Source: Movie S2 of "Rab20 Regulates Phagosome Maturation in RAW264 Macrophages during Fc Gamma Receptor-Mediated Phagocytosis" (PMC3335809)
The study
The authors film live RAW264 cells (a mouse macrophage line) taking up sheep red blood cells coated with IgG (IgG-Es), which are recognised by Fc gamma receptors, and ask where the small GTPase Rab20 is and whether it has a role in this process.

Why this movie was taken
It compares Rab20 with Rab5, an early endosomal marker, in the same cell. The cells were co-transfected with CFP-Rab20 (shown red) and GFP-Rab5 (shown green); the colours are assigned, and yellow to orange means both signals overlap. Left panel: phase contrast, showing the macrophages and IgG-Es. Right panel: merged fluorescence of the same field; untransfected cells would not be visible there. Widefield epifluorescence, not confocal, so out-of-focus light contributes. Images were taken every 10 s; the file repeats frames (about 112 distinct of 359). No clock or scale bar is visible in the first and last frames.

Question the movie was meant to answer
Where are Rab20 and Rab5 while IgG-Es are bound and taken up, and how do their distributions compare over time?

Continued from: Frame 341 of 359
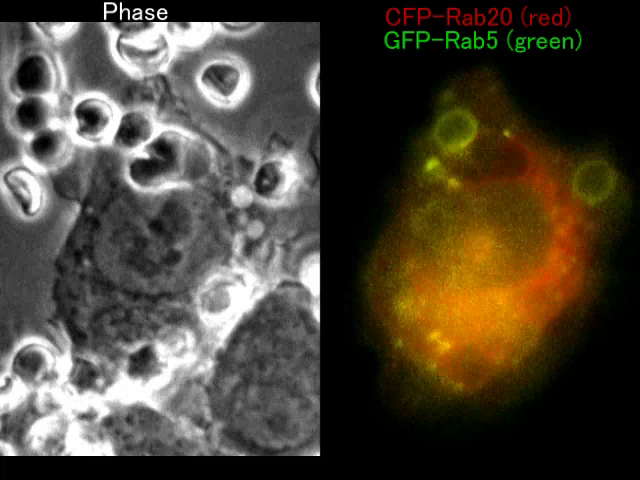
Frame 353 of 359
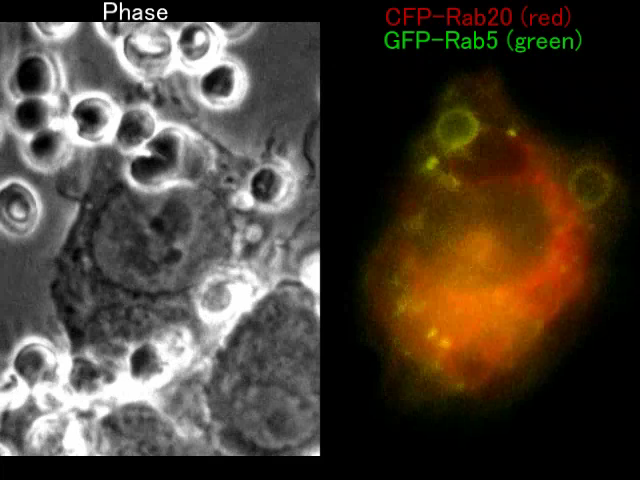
The macrophage holds its two newest erythrocytes inside rims carrying both Rabs and draws one slightly closer. In about 10 s, the erythrocyte on the vacuole-rich flank becomes rounder and presses toward a phase-bright vacuole, and its ring shifts with it. That shared movement supports membrane attached to the particle, although sealing is unproven. Its Rab5 ring dims while the Rab20 ring holds, but Rab5 signal falls relative to Rab20 across the whole cell at the same time, so focus or exposure is as likely as Rab5 release. The ring around the small, previously squeezed erythrocyte persists, with spots of both Rabs still at its base.

Rab20 continues to border the older hollow, where Rab5 is nearly absent and the grey disc fades further, as expected of a deeper or partly degraded particle. In this cell, then, the newer particles carry Rab5 and Rab20 together and the older ones mainly Rab20. Because the older pair earlier wore rims of both, the sequence on those particles is Rab5 leaving first while Rab20 remains.

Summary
This macrophage binds IgG-Es, most likely through Fc gamma receptors, and encloses them one by one; actin probably drives the cups. The file holds 38 distinct images, so at the stated 10 s interval it lasts just over 6 min. One IgG-E sits at the margin from the start, with a soft Rab20 collar and no Rab5 ring, while Rab5 puncta gather nearby. At about 2.5-3 min (frames 142-171), contours around two neighbouring erythrocytes sharpen into rims carrying both Rabs. They persist while their erythrocytes fold and crease. At about 4-5 min (frames 237-284), the wall between the two becomes hard to see and Rab5 breaks into patches, while Rab20 keeps outlining the pair as one hollow. The first IgG-E turns into a grey disc within one 10 s step at about 4.6 min (frames 256-265), perhaps through haemoglobin loss. From about 5 min (frames 294-341), two more erythrocytes gain rims of both Rabs, which persist to frame 353. Sealing is never directly shown.

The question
Early Rab5 puncta gather near bound particles (frames 48-95), and Rab5 rims form around four erythrocytes (frames 161-228 and 303-353). Rab20 traces the same rims from the first image in which they are sharp, so neither Rab clearly arrives first. The rims are relatively Rab5-rich. Spill-over between the two signals could inflate the early Rab20 rim, but the companion recording of Rab20 alone shows such rims during uptake. On the first pair the two Rabs then diverge: between frames 228 and 275 local Rab5 signal falls by about 40% and Rab20 by about 20%, while their balance over the nucleus changes little. By frames 284-313 Rab20 borders the hollow and Rab5 is reduced to patches. This supports overlap on early phagosomes followed by Rab5 leaving first. Widefield blur and Rab20-rich cytoplasm around the deeper particles limit how much of the later border can be assigned to membrane.

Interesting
1. The first IgG-E never shows a Rab5 ring, yet has a Rab20 collar from early on and later turns grey. It may have been an enclosed phagosome past its Rab5 stage before filming began, or a bound particle whose uptake was delayed. Uncertain; test by filming from first contact with an outside-added anti-erythrocyte antibody to reveal open cups.

2. Rab5 stays on the first pair for about 2 min, then leaves before Rab20. In RAW264.7 cells Rab20 prolongs Rab5a on phagosomes and interacts with the Rab5a activator Rabex-5 (PMC4004979), so the expressed CFP-Rab20 might itself lengthen this stage. Moderately sure of the order, low confidence in the cause; test Rab5 residence with Rab20 depleted, at endogenous level and overexpressed, plus a soluble fluorescent protein as control for cup cytoplasm.

3. Two rimmed erythrocytes come to share one hollow with no visible wall (frames 247-284), just as Rab5 is being lost. Their phagosomes may fuse, perhaps through Rab5-dependent docking, or simply be crowded. Low confidence; test with a membrane marker in confocal z-stacks and mixing of differently labelled prey contents.

